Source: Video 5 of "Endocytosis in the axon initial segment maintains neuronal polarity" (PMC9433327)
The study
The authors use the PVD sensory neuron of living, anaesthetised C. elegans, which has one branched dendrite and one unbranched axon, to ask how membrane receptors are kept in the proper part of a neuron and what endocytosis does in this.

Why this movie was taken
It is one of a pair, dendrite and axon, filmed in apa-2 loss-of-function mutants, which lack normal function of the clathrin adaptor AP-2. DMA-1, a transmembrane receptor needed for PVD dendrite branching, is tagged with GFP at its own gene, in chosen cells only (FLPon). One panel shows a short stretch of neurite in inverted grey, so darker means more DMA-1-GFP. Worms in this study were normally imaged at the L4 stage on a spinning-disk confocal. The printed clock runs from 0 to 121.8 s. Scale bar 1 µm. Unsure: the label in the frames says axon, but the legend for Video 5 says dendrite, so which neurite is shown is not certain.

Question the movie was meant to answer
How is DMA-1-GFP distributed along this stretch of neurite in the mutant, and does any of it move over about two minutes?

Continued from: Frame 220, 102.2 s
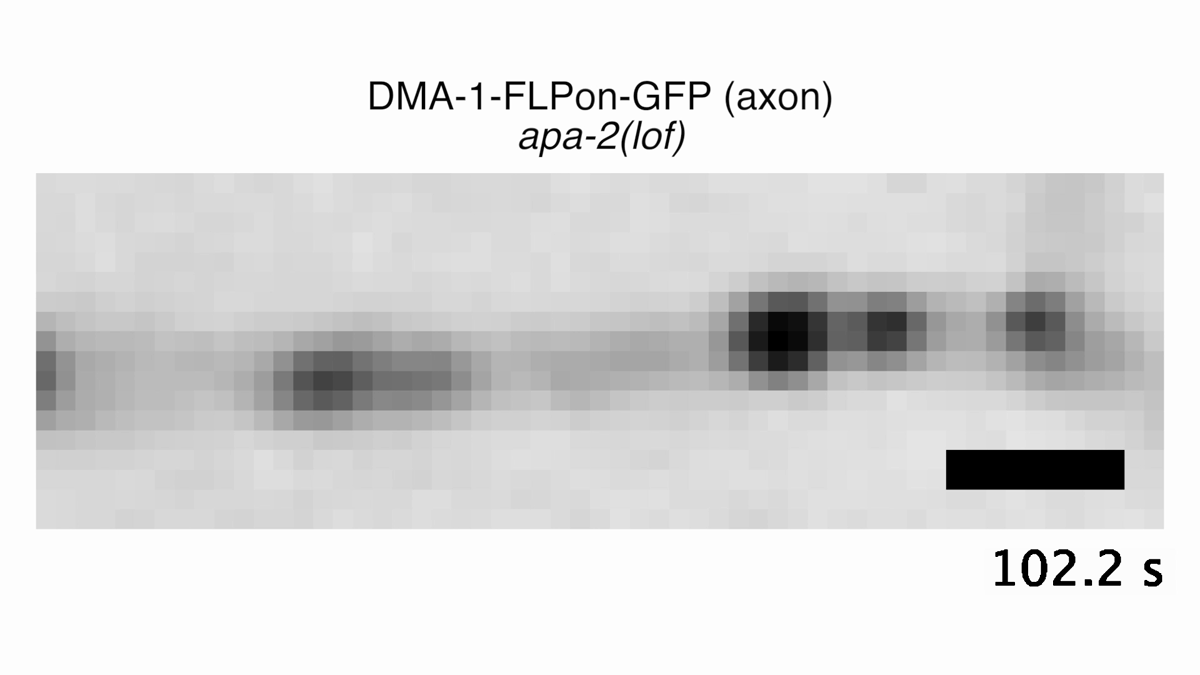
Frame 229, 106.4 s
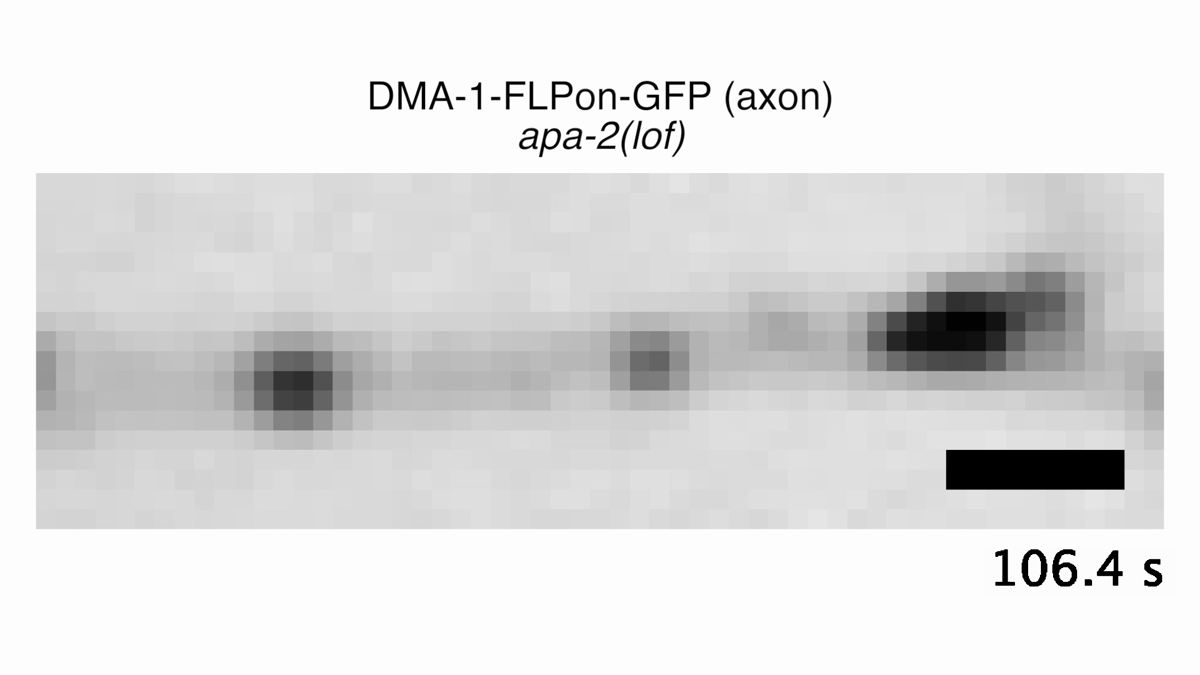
The neurite continues to haul its large DMA-1 carrier toward the sparser end, now together with the middle punctum. The two merge into one round body by 103.6 s. Its trailing edge then advances about 0.6 µm by 106.4 s, roughly 0.2 µm/s, and its stretched front touches the last punctum, which stays put. No DMA-1 punctum remains at the middle site, so that structure was probably carried along, stacked or fused. The slower pace than before contact could reflect added drag or short pauses.

A weaker DMA-1 structure follows. The punctum beside the rear one has left by 103.6 s, and a weak body on the shaft advances about 0.9 µm by 105.0 s (0.65 µm/s), a motor-like pace. By 106.4 s a stronger punctum lies about 0.3 µm further back with a faint patch ahead of it, so the carrier may have reversed or a second one arrived behind it. This separation favours stacking over a lasting link to the rear punctum, which itself shifts about 0.2 µm toward the crowded end.

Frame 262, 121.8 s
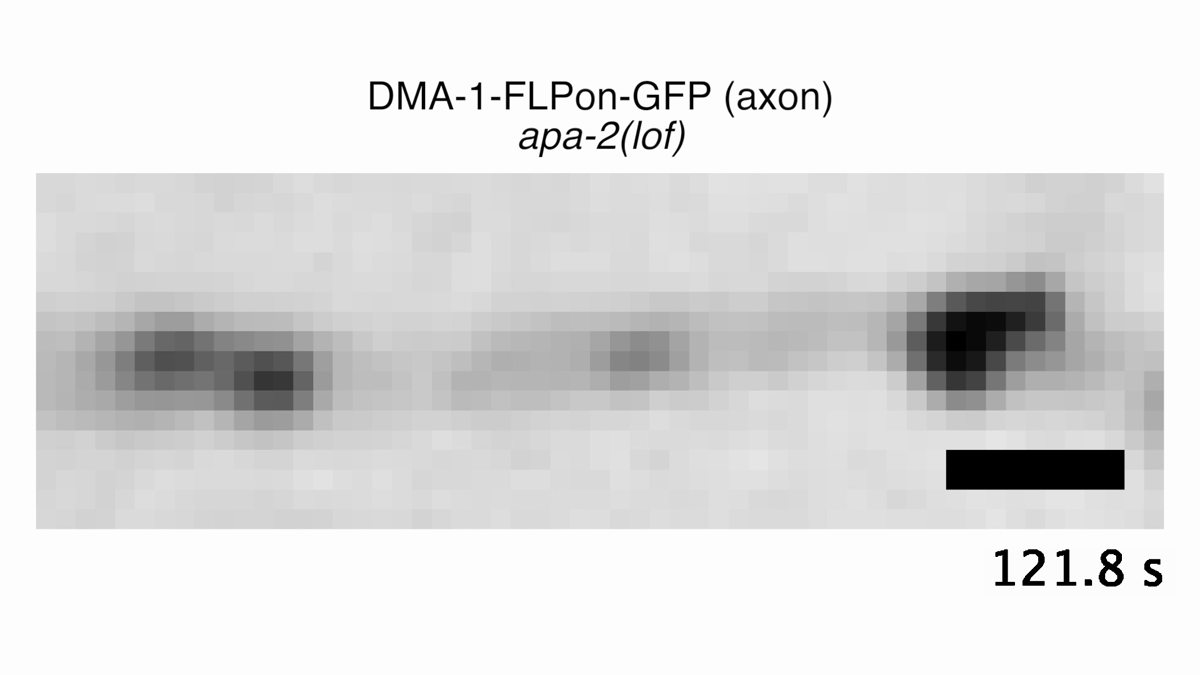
The neurite ends the movie with its large DMA-1 carrier stalled against the last punctum, while a new carrier arrives behind the rear one. The large body's densest signal shifts about 0.3 µm forward by 109.2 s and then back by 113.4 s, when the last punctum shows again as a shoulder. That fits carriers sliding past each other or motors pulling both ways. By 121.8 s its trailing edge has drawn in about 0.2 µm, but contact still does not prove fusion.

The smaller punctum behind it wavers by 0.1 to 0.3 µm in both directions without net progress, like a tethered or opposed carrier. The crowded edge stays empty of puncta until 119.0 s and shows only a faint trace at 120.4 s. By 121.8 s a carrier lies about 0.6 µm behind the nearly still rear punctum, having probably entered at about 0.5 µm/s, a motor-like pace.

The mutant neurite thus still moves DMA-1 both ways in brief runs and long pauses. DMA-1 also runs both ways in the study's wild-type dendrite movie, so this movement alone does not show an effect of AP-2 loss.

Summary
PVD distributes DMA-1 by moving receptor-bearing membrane carriers along its neurites and balancing delivery against endocytosis, which loss of AP-2 should impair. In this mutant neurite, probably the dendrite, DMA-1-GFP lies mainly in a few strong puncta, probably vesicles or endosomes, over a weak shaft signal. The puncta alternate brief runs with long pauses. Carriers probably enter from the crowded end in the first seconds, leave the joined body by 4.2 s and run on at up to 1.3 µm/s or more. A large carrier runs about 1.1 µm toward the sparser end from 35.0 to 37.8 s, then stalls beside the middle punctum. Another carrier enters from the sparser end by 77.0 s and apparently crosses the stretch, leaving view by about 98-99 s, if its identity held through several contacts. The large body reverses at 102.2 s and ends stalled against the last punctum at 121.8 s. Most resolved runs, near 0.4-0.6 µm/s, fit microtubule motors, although no motor was labelled. The tissue drifts only about 0.4 µm toward the crowded end in two minutes, far too little for these runs. Many puncta met and separated, so contact usually did not mean lasting fusion. Signal falls by roughly 40-50% over the movie, probably mostly by bleaching, so early and late strengths cannot be compared.

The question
The movie answers both parts clearly for this one stretch. DMA-1-GFP is concentrated in roughly four to six uneven puncta, with faint signal between them (0.0, 12.6, 53.2 and 91.0 s). Much of it moves, in both directions: toward the sparser end at 35.0-37.8 s and 102.2 s, and toward the crowded end at 77.0-98.0 s. Other puncta hold still for many seconds. Individual identities are uncertain wherever puncta touch.

The wider meaning comes from the companion movies. The label here says axon and the legend dendrite; the other mutant movie has the reverse mismatch and shows diffuse DMA-1 without lasting puncta. Each movie matches its legend, so the labels were probably exchanged and this is the dendrite. Wild-type dendrite also shows DMA-1 puncta running both ways, whereas wild-type axon initial segment holds nearly immobile puncta. Punctate, mobile DMA-1 in the dendrite therefore seems to survive loss of AP-2, while the mutant axon probably becomes diffuse. These are single examples, and surface and internal receptor cannot be separated.

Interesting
1. The large carrier reverses at 102.2 s, running at about the same speed (0.4 µm/s) as its earlier run. It may bear both kinesin and dynein. Reversal is fairly certain, the motors are a guess. Kymographs in kinesin and dynein mutants, with a microtubule-polarity marker, would test this.

2. Carriers meet, pause and separate (37.8-53.2 s, 56.0-71.4 s), and one appears to pass several puncta (78.4-98.0 s). They could be using separate tracks or exchanging cargo briefly. Separation is well supported, passage moderately so, and exchange is untested. Photoconverting DMA-1 in one carrier, with super-resolution imaging, would show whether cargo transfers.

3. Mobile DMA-1 carriers persist despite AP-2 loss. They could be secretory vesicles, or endosomes formed without AP-2 or by a residual half-complex, which keeps some function in worms lacking the α subunit (PMC3591783). In wild type most transgenic DMA-1 puncta overlapped RAB-7 (PMC4669152). The persistence is clear, the source unknown. Co-imaging with RAB-5, RAB-7, RAB-10 and RAB-11, plus a pH-sensitive extracellular tag, in wild type and mutant axons and dendrites would separate these and show the surface share.

